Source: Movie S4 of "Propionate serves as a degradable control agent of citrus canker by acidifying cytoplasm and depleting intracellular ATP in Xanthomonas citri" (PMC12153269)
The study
The authors expose Xanthomonas citri subsp. citri, strain CQ13, to different propionate salts (sodium, potassium, ammonium) and ask how these affect the bacterium's growth and physiology.

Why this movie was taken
It is one of four time-lapse movies of wild-type cells on XVM2 agarose pads: no propionate (Movie S1), 50 mM sodium propionate (S2), 20 mM potassium propionate (S3) and 5 mM ammonium propionate (S4, this one). Single panel, many individual bacteria in one field, seen as dark rods on a grey background. No fluorescent marker is mentioned; it looks like phase contrast, but the text available does not name the optics. Imaged at 28°C. The printed label reads "treatment with AP" (ammonium propionate), with a clock running from 0.0 to 100.0 min over 6 frames, so about 20 min apart if evenly spaced. No scale bar is visible in the frames shown.

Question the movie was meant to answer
What do individual cells do over time on a pad containing ammonium propionate, in terms of length, division and number?

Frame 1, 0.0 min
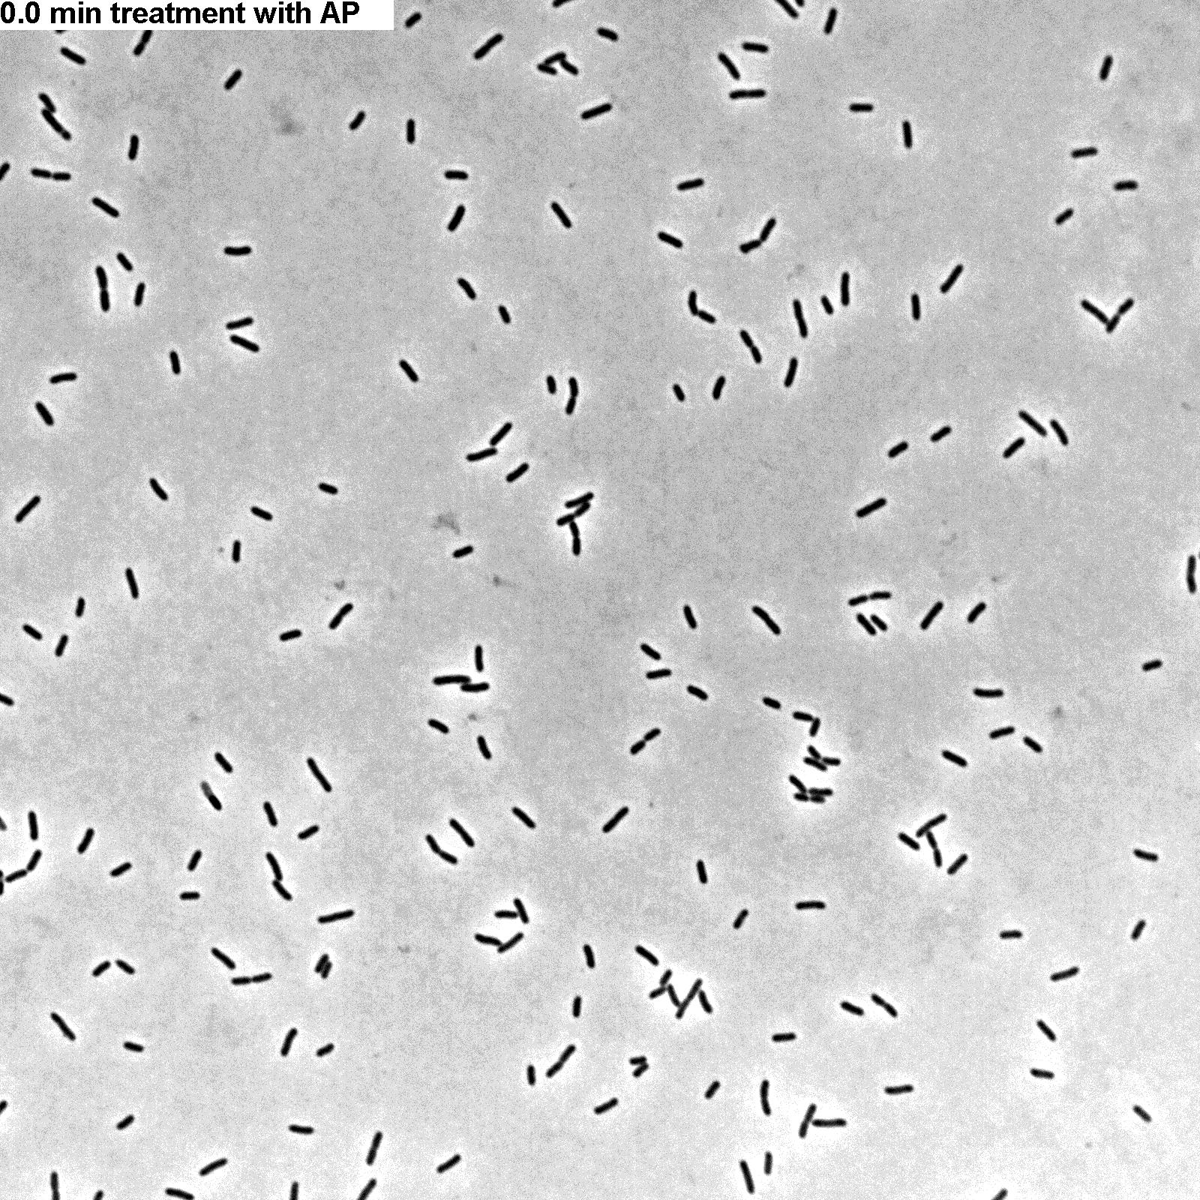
Each rod is a single *Xanthomonas citri* cell, a Gram-negative plant pathogen that multiplies in the spaces between citrus leaf cells, an environment XVM2 medium is designed to mimic. In rod-shaped bacteria generally, new peptidoglycan inserted along the side wall lengthens the cell. An FtsZ ring at midcell then directs septum building, and the two daughters separate. Ammonium propionate could disturb this cycle: undissociated propionic acid can cross the membrane and acidify the cytoplasm, and propionyl-CoA can poison central metabolism if it builds up. Yet propionate may also serve as carbon and ammonium as nitrogen, so the salt could slow, block or feed growth. The pad holds cells in place, so elongation without division, division, and arrest can be told apart.

At the clock's zero, the population looks like an unsynchronised one caught across its cell cycle. Short, probably newborn rods lie among rods about twice as long, some pinched at midcell, and several end-to-end pairs are probably just-separated sisters. No cell is filamentous, and nearly all are uniformly dense, arguing against widespread lysis; one rod has a paler half, possibly damaged. Most cells lie apart, with small clusters that may reflect deposition or earlier division. One frame cannot show whether growth is continuing.

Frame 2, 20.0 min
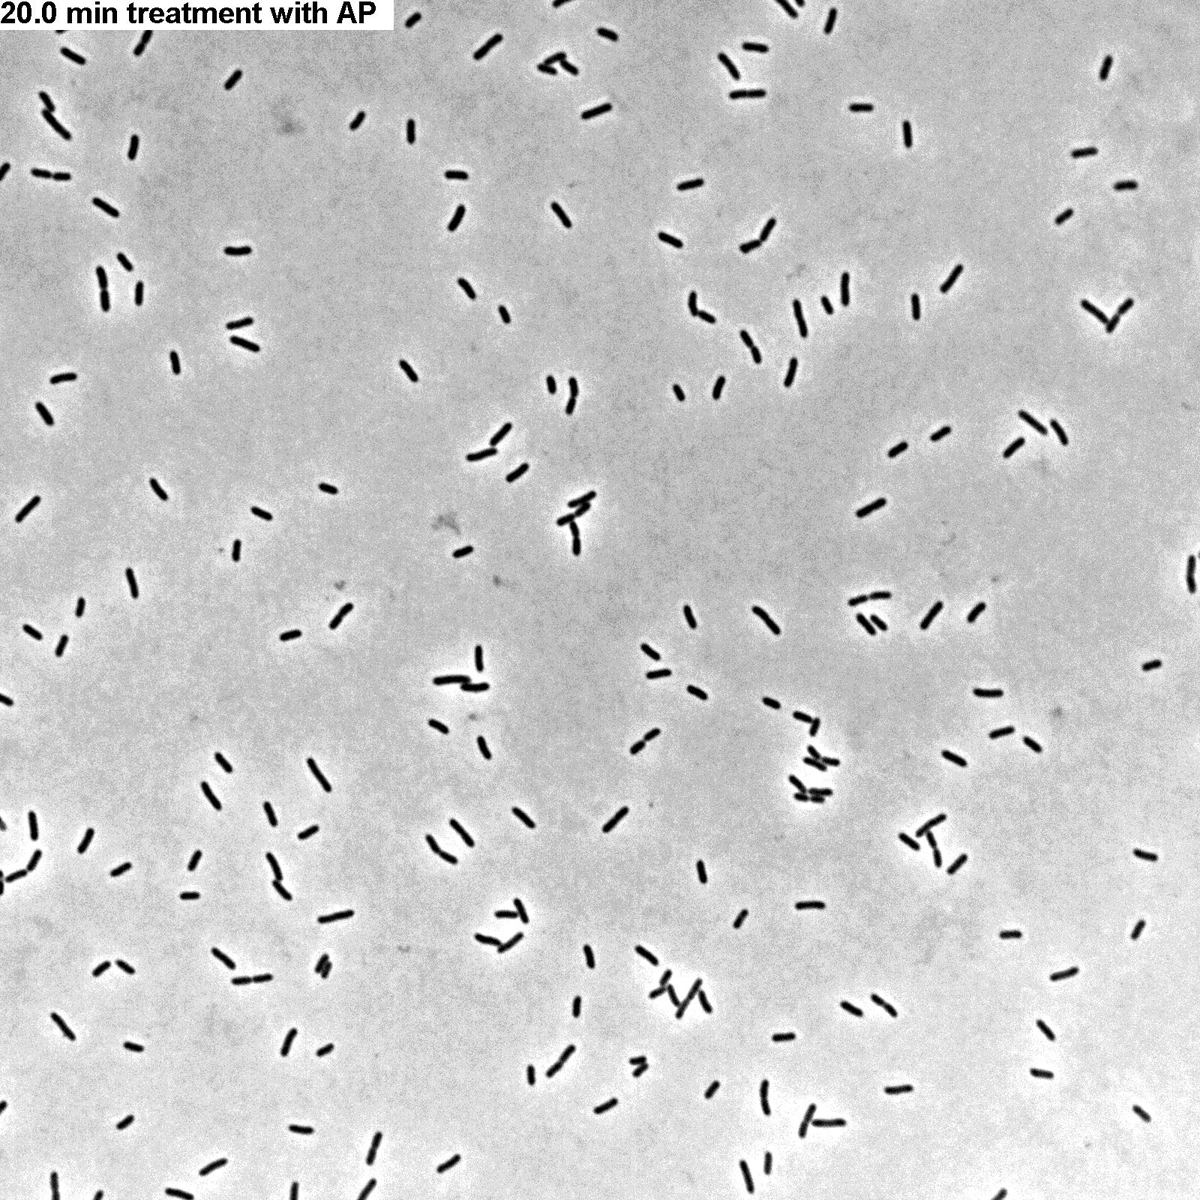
The cells neither lengthen nor divide in these first 20 minutes: tracked isolated rods keep their lengths to within about 1% on average, cells pinched at midcell remain joined, and end-to-end pairs move no farther apart, so wall synthesis and septum closure are either stalled or too slow to show. A normal lag after transfer to the pad is a weaker explanation than it might seem, because untreated cells on the same medium (Movie S1) already gain about 4% in length and 7% in area over this interval. The difference is still small, and the ammonium propionate rods begin about a fifth shorter than the untreated ones, so the two populations may not have started in the same growth state.

The cells stay dense and smoothly outlined, with no sign of lysis, so the salt is not causing rapid envelope failure, although intact cells need not be metabolically active. Two lone rods turn by 6–9° without growing, which loose attachment could explain. The rod with the paler half is now evenly dark, which weakens my earlier suggestion of damage; a passing plasmolysis or an optical effect could explain it.

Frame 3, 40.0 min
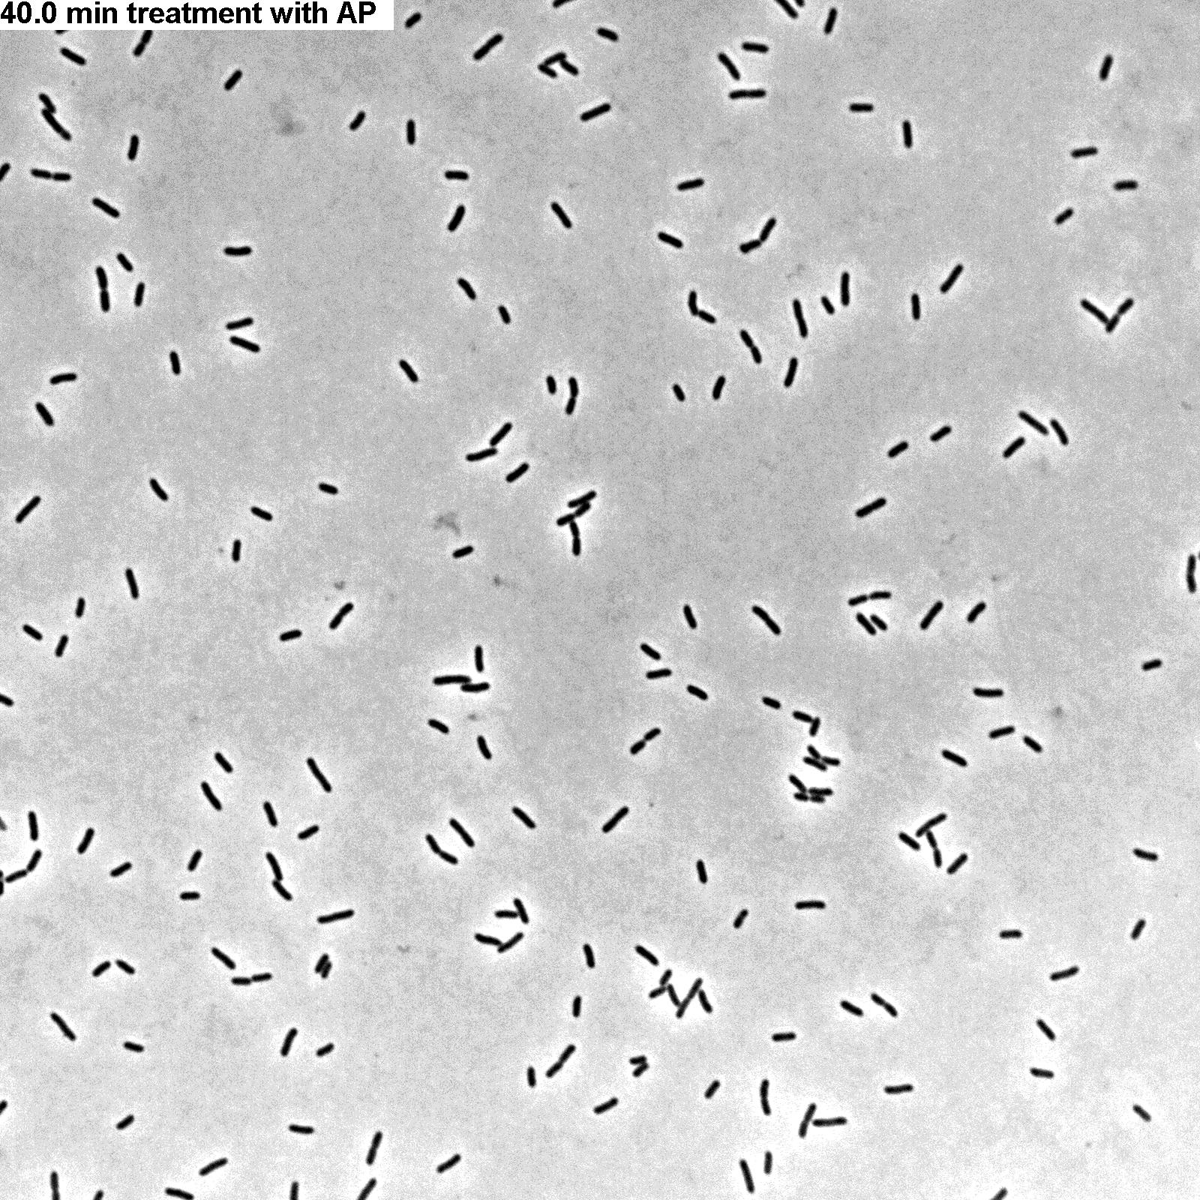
The population remains at a standstill. Across 40 minutes median rod length changes by less than 1%, cells pinched at midcell stay joined without their constrictions deepening, and no new daughter cells appear. The tight clusters are a sensitive test, because even slight elongation would make touching cells push or slide past one another, yet they keep their arrangement. Untreated cells (Movie S1) have by now lengthened by about 12%, their midcell constrictions are deepening and a few have parted into daughters. The pad and medium therefore support growth within this time, and neither ordinary growth nor a normal pad lag fits the treated cells well.

Both elongation and division are stalled or very slow. A block of division alone would let cells lengthen into filaments, so a general brake is more likely, perhaps cytoplasmic acidification or disturbed propionyl-CoA metabolism. A longer lag caused by the salt or by a different starting state could look the same. The cells remain dense and intact, so lysis is not the cause.

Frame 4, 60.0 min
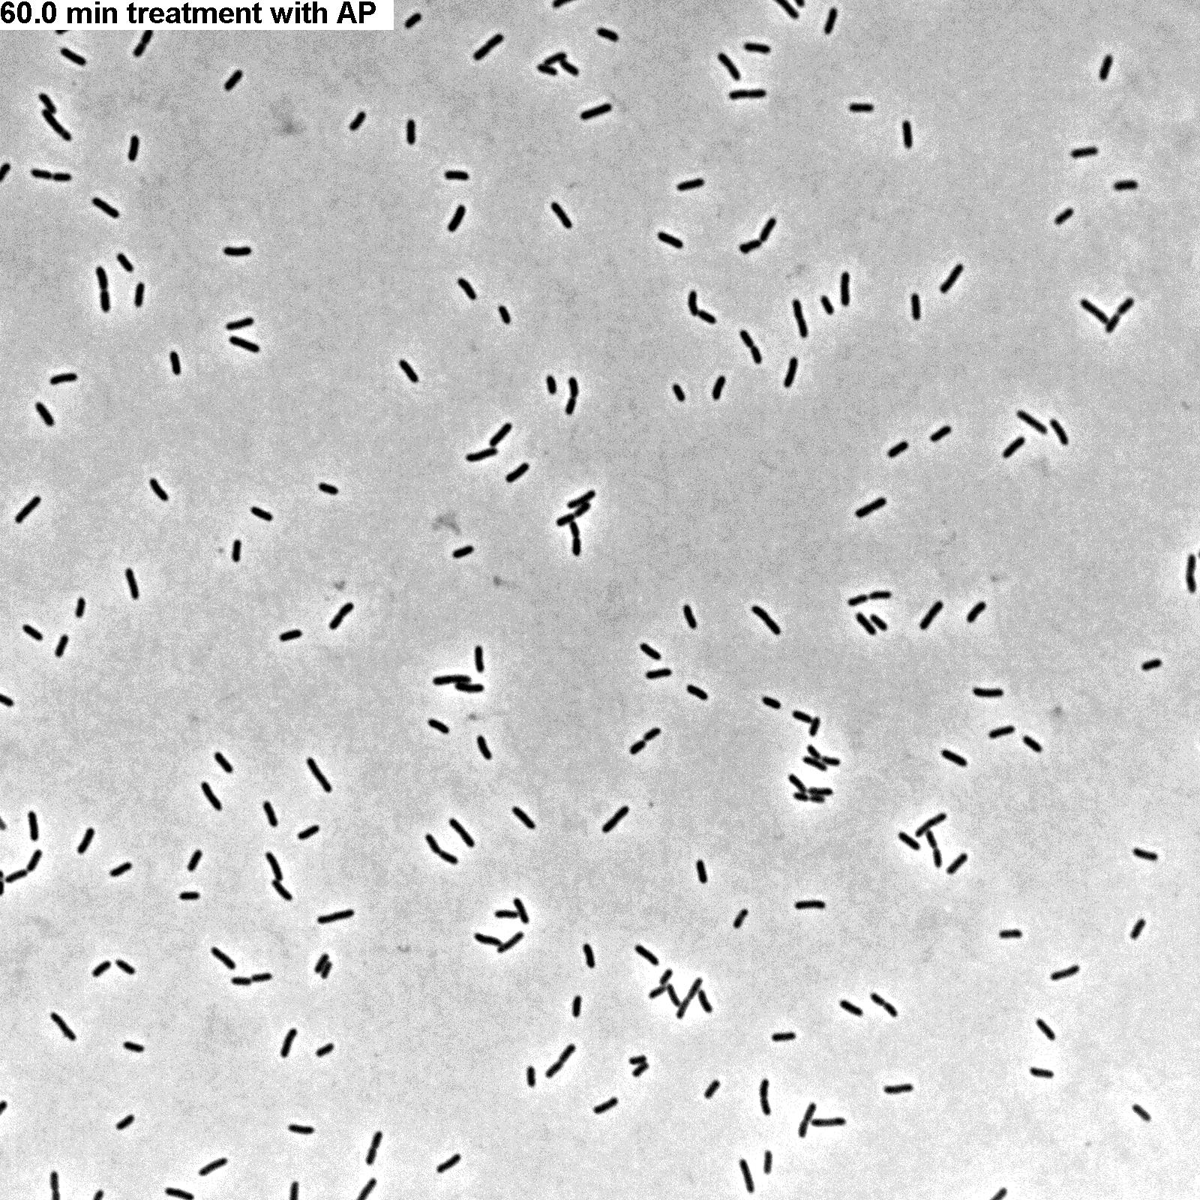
The standstill now spans a full hour: median rod length is within 1% of its starting value, there are no new daughter cells, and the cells pinched at midcell are still joined. Untreated cells (Movie S1) have by now grown by about a quarter in length and begun to separate in numbers, so neither ordinary steady growth nor a normal pad lag explains the arrest.

One rod in a three-cell cluster has slid along its neighbour by roughly a third of a cell length. It has not lengthened, so this is a shift rather than growth; slight settling on the pad or weak pilus-driven movement could explain it.

XVM2 already contains about 20 mM ammonium (PMC2875408), so the extra 5 mM is unlikely to be the brake. Propionate is the better suspect, since the sodium and potassium salts, which add no ammonium, also hold cells at almost constant length (Movies S2 and S3, at higher doses). At the medium's pH of 6.7, only 1–2% of propionate is undissociated, so metabolic interference is probably at least as plausible as acidification. In *Neisseria meningitidis*, 5 mM propionate can stop growth without killing, and on some carbon sources a mutation impairing propionyl-CoA synthesis relieves the block (PMC12671195). The cells remain dense and intact, which fits stasis better than lysis but does not prove viability.

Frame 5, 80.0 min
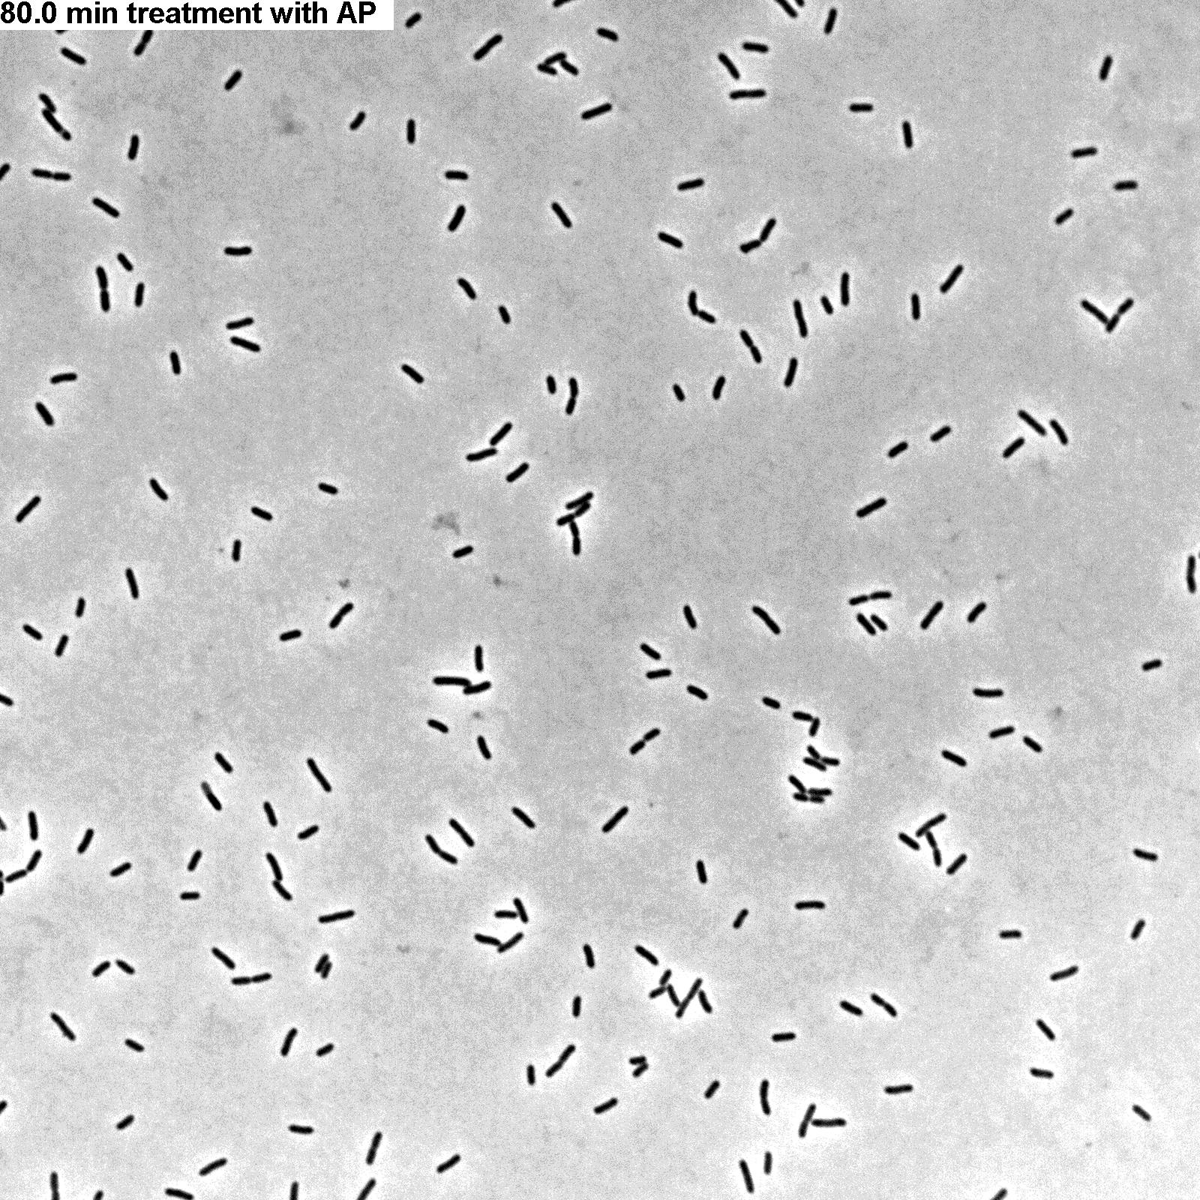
Growth and division stay halted at 80 minutes. Isolated rods match their earlier lengths to within 1% on average, cells pinched at midcell have not separated, and crowded clusters mostly keep their packing, with no new daughters to be found. Untreated cells (Movie S1) have by now gained about 40% in area, with many new daughters separating, so any growth here must be far slower than normal. With neither filaments nor completed septa, the brake still appears to act on the whole cell cycle, probably through metabolism.

A few cells do move. In the three-cell cluster noted at 60 minutes, the rod that had slid inward is displaced outward again and swings about its contact with its neighbour. Two lone rods elsewhere pivot by 12–14°, one also shifting by about a fifth of its length, and none lengthens. Nearby cells hold still, which weakens pad settling as the cause. Loosely held cells may be jostled passively; pilus or flagellar activity would instead imply energised, living cells, but frames this far apart cannot distinguish them.

The rod that had a paler half at the start, and was evenly dark since, now shows one paler part again with a sharp inner boundary. Local shrinkage of the cytoplasm from the wall or an optical effect could explain it; damage is also possible, but its earlier recovery argues against simple lysis.

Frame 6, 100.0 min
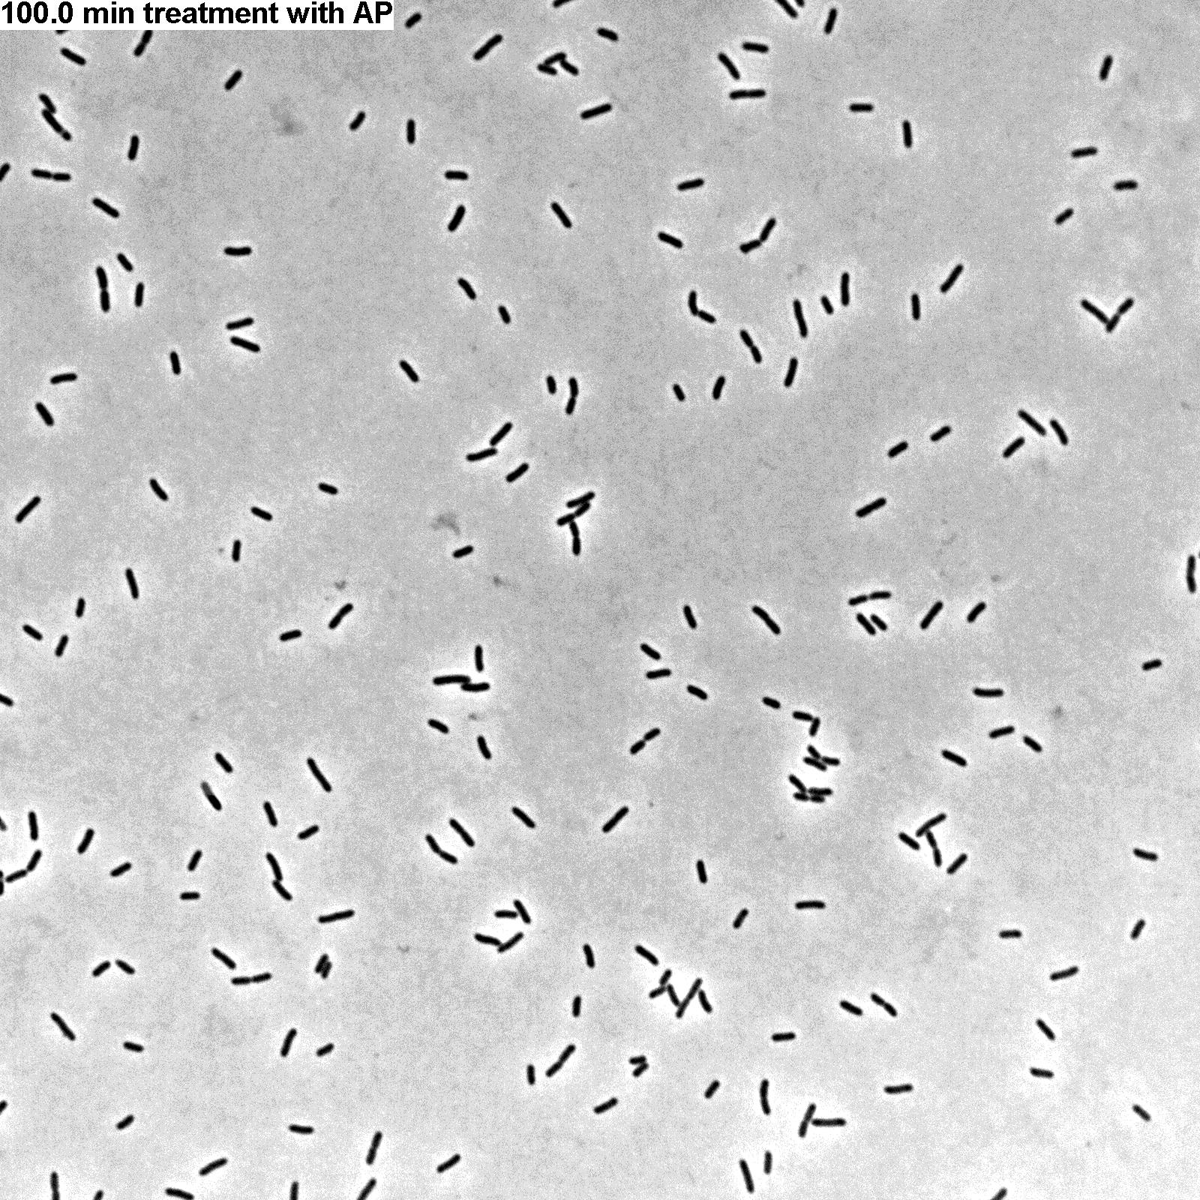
The population ends the 100 minutes as it began: median rod length differs from the start by less than 1%, pinched cells remain joined, no new daughters appear, and even the most crowded clusters keep their packing. Untreated cells (Movie S1) gain about 60% in area over the same time, a doubling in roughly two and a half hours, and the number of separate bodies rises by about a third. Propagation on ammonium propionate is thus effectively halted. With elongation and septation stopped together, a brake on biosynthesis or energy supply fits better than a specific division block. Propionyl-CoA toxicity is one candidate, but the movie identifies no target and cannot show whether the cells would recover.

The rod in the three-cell cluster and the two lone rods that had pivoted at 80 minutes have swung back almost exactly to their starting poses, still without growing. Such a return suits a cell tethered or seated in a fixed spot better than one crawling away. The rod that regained a paler half at 80 minutes still has it, and the pale part is now slightly longer. This could be local plasmolysis, damage or an optical effect; since nearly every other cell stays dense, widespread lysis is not occurring. The untreated comparison makes a treatment effect likely, although the treated rods started about a fifth shorter.

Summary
*Xanthomonas citri* normally multiplies by inserting new side wall to lengthen, then building a septum at midcell and separating into two daughters. Here, on 5 mM ammonium propionate, this cycle stays halted. At 0 min the population includes short rods, longer rods and cells pinched at midcell. Median rod length then stays within 1% of its starting value through 100 min, while pinched cells remain joined and crowded clusters largely keep their packing. Untreated cells (Movie S1) lengthen from the first 20 min, gain about 60% in area by 100 min and separate many daughters, so the medium and pad support prompt growth.

Because lengthening and septation stop together and no filaments form, a general brake on biosynthesis or energy supply fits better than a specific division block. Propionyl-CoA or methylcitrate toxicity and cytoplasmic acidification are possible causes that the movie does not test. The cells stay dense, so mass lysis is not the cause. A few loosely held rods slide or pivot, mainly at 60 and 80 min, and the largest movers are back near their starting poses by 100 min.

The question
Individual cells do not measurably lengthen, divide or increase in number over 100 minutes. The 0, 60 and 100 min frames show this best: isolated rods keep their lengths and pinched cells stay joined. Any growth is at least ten times slower than in the untreated cells, whose mass doubles in about two and a half hours. Comparison with Movie S1 makes a normal pad lag unlikely and a treatment effect likely. One caution is that rods in all three propionate movies start about a fifth shorter than the untreated rods, so growth state or handling before the first frame may differ. Sodium and potassium propionate (Movies S2 and S3) also nearly stop growth, which points to propionate rather than ammonium, although the doses differ and no ammonium-only pad was available. The movie cannot tell reversible stasis from death.

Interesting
1. Clearly pinched cells never separate and their constrictions do not deepen, whereas comparable untreated cells pinch further and part within the movie. The brake may stop even late septation, perhaps through lack of energy or wall precursors. Confidence is moderate to high that late division is held, low about why. A membrane dye, fluorescent D-amino acid labelling and FtsZ-GFP would test it, followed by washout to look for resumed division.

2. A few rods move without growing, and three displaced at 80 min return almost exactly to their original poses at 100 min. This suits passive jostling at a fixed attachment, but pilus or flagellar activity in energised cells is possible; *X. citri* does twitch on agarose pads, shown after hours of growth (PMC8389850). Confidence in motility is low. Imaging every second, with pilus and flagellar mutants and killed cells, would distinguish these.

3. One rod has a paler half at 0 min, is evenly dark from 20 to 60 min, and is partly pale again at 80 and 100 min. The sharp boundary, which shifts along the rod, hints at cytoplasm pulling away from one end, and the recovery argues against simple lysis; an optical effect remains possible, and confidence is low. The first and last frames are different images, so a repeated frame is not the reason. Focal stacks with membrane and viability dyes would test the rest.

